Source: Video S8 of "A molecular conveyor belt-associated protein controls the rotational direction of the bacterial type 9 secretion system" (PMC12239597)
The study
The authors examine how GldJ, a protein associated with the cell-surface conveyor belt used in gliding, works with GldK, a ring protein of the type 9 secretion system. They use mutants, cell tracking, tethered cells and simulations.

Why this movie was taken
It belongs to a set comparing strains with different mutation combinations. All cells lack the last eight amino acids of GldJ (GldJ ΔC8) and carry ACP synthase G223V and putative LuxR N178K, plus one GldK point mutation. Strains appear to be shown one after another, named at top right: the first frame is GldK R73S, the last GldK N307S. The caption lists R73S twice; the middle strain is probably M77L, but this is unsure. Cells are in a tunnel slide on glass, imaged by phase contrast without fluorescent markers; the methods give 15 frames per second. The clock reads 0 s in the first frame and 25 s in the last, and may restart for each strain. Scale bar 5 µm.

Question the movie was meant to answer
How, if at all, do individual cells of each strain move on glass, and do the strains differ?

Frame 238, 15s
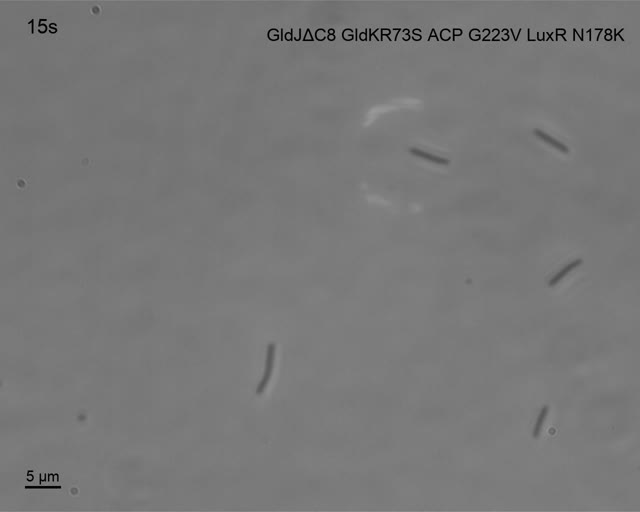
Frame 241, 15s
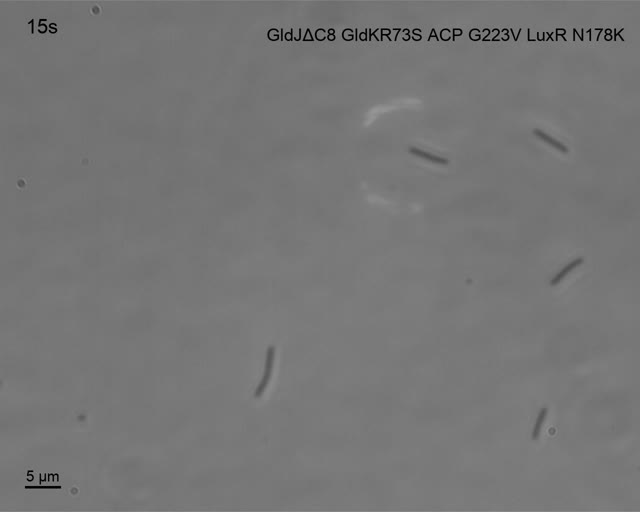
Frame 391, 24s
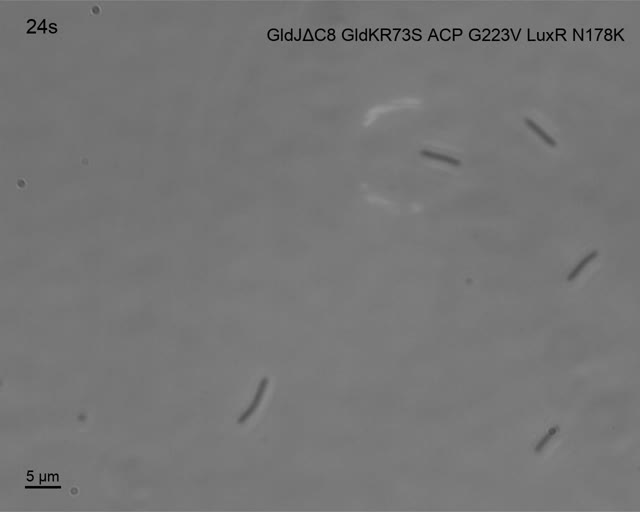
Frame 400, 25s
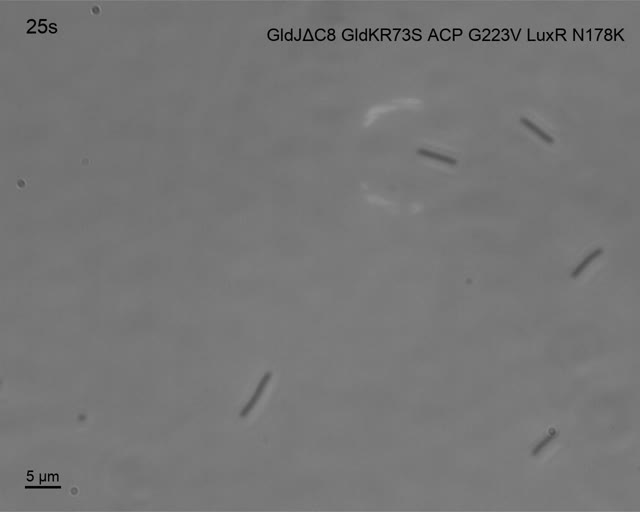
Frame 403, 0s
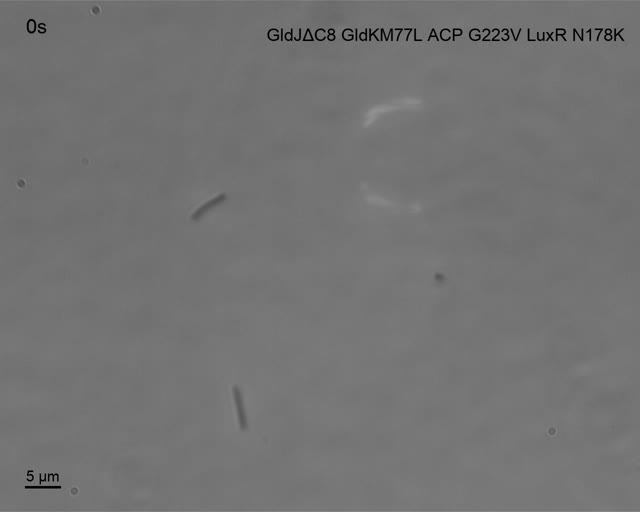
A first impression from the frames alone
A near-periodic shuttle between the same two end positions, suggesting one adhesin contact circulating on a looped track. Seen: from about 10 s the cell's lower turning points fall near 10-11, 17 and 24 s and its upper ones near 14-15 and 19-20 s, so each half-cycle lasts about 3-4 s. On the contact sheets the turning points repeat to within roughly 1 µm, and the stroke (about 4-6 µm) stays below the cell's length (about 7 µm). The notes described competing adhesin populations, which need not give regular timing or repeated end points. Inference: one dominant SprB contact stuck to the glass may travel nearly pole to pole, round the loop and back, so the cell slides one track length each way. At about 2 µm/s this gives roughly the observed half-period. If so, poor persistence in this strain could mean too few or too static contacts rather than random motor switching. Only about four half-cycles in one cell are visible.

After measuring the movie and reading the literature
A gliding bacterium shuttles with its bend unturned
One bent bacterium slid back and forth four to six micrometres five times without its bend turning over, but its rhythm is no more regular than expected from the best of fifty such cells, and the movie does not support a single sticky contact running round a helical track.

The movie cannot show adhesins, so the cause of the reversals is untested. The regularity test came out against the first reader's claim.

The motion itself is there. One bent GldK R73S cell, tracked in every decoded frame, makes five large strokes of 3.9-5.7 um in 2.6-4.6 s, each shorter than its 6.9 um length. Lower turning points repeat within 0.8 um; upper ones spread over 1.8 um. None of its four neighbours moves with it, so flow and stage drift are out.

Its autocorrelation is the highest of 50 moving suppressor cells. Alone that would be unusual (p = 0.026), but random reversals with the pooled intervals give at least one such cell in 73% of sets of 50. Strokes do not lengthen with cell length, and 16 of 50 cells make a run longer than their body. In the other direction, 95% of 253 strokes are shorter than the cell, and intervals are less variable (CV 0.71) than memoryless switching, partly because small reversals were filtered out.

Does one contact run round a loop? One spot on the glass stays under the cell and lies within 1.7 um of an end at all six large reversals, but a simulated cell swivelling about its own centre does as well in a quarter of runs. The direct pivot test leans weakly toward the fixed spot.

The bend is more telling, though not decisive. Wild-type cells turn once per 6.1 um on their helical track (PMC9870892). A nearly full turn should reverse this cell's visible bend on the way, yet it kept its side and size through all five strokes. Of 12 bent suppressor cells that travelled over 14 um, this is the only one that never flipped; nine flipped repeatedly and two once (one checked by eye). Against my reading, some of those cells also travel far between flips, including an N307S cell shuttling about 6 um for 20 s with its bend on one side. Bend flips are therefore an imperfect gauge of roll, and glass may hold a bend flat.

I favour ordinary reversing gliding by changing groups of adhesins (inferred, about 60%); coordinated motor switching, an elastic tether and the single contact all remain possible. The paper already reports oscillatory motion in these mutants. What is left as new is one cell's shuttle without a bend turn. Several classic gliding papers could not be opened. The decisive experiment is to label the body and SprB together in many bent cells.

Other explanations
1. One glass-bound adhesin running nearly pole to pole round a helical loop (first reader), about 12%. For: one lab point stays on the body throughout (rms 0.19-0.21 um) and is 0.0-1.7 um from an end at 6 of 6 large reversals; strokes 5 of 5 below cell length; the pivot regression leans toward a lab-fixed point (slope 0.45-0.49, r 0.34-0.37). Against: a null pivoting on the body centre fits as well in 25% of runs; 4 of the 6 reversals came 1.2-1.7 um from the end; 16 of 50 cells made a run longer than their body; wild-type cells turn once per 6.1 +/- 1.1 um, yet 0 of 5 strokes turned the bend. Loopholes: glass may hold the bend flat, a flexible body may hide roll, or the track may be straighter here.
2. All motors switching direction together, about 15%. The supplement reports tethered motors of both senses in evolved strains. Untested here.
3. Elastic tether to glass, about 10%. Slowing near turns and return to one place fit it; drifting ends and the irregular start count against it. Not tested directly.
4. Flow or stage drift, about 3%: rejected by 4 of 4 neighbours.

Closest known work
Nearest opened: PMC9870892 (keyword passages): wild-type cells roll once per 6.1 um, roll rate is proportional to speed, SprB moves between poles on a helical loop and can turn in mid-cell, cells switch direction often. Same: adhesin-driven reversing cells. Left as new: only that one bent suppressor cell made five large strokes without its bend turning.
PMC12239597 (source, opened): same strains, oscillatory motion; no timing or roll.
PMC13104615 (keyword passages): review; adhesins move along the cell and round poles, screw-like motion; no shuttle in passages returned.
PMC8986121 (keyword passages): cells treated with nigericin jiggle about one place; no periodic shuttle in passages returned.
PMC3704026, PMC5018149, PMC4688146, PMC4319542 (tried, not available): unread and may already describe reversals of this kind.

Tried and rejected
Periodicity beyond chance: came out negative after allowing for 50 cells. Fixed-glass-point pivot: inconclusive. Stroke scaling with cell length: absent. Flow or drift: rejected. Exponential comparison for this cell: printout cut off, no value claimed. Could not be run: SprB position at reversal in R73S, motor sense during reversal, and a body-roll marker. Limits: every third frame only (0.2 s), about 26 s and one field per strain per movie, strains pooled, and the 50 cells were chosen for moving more than 2 um.

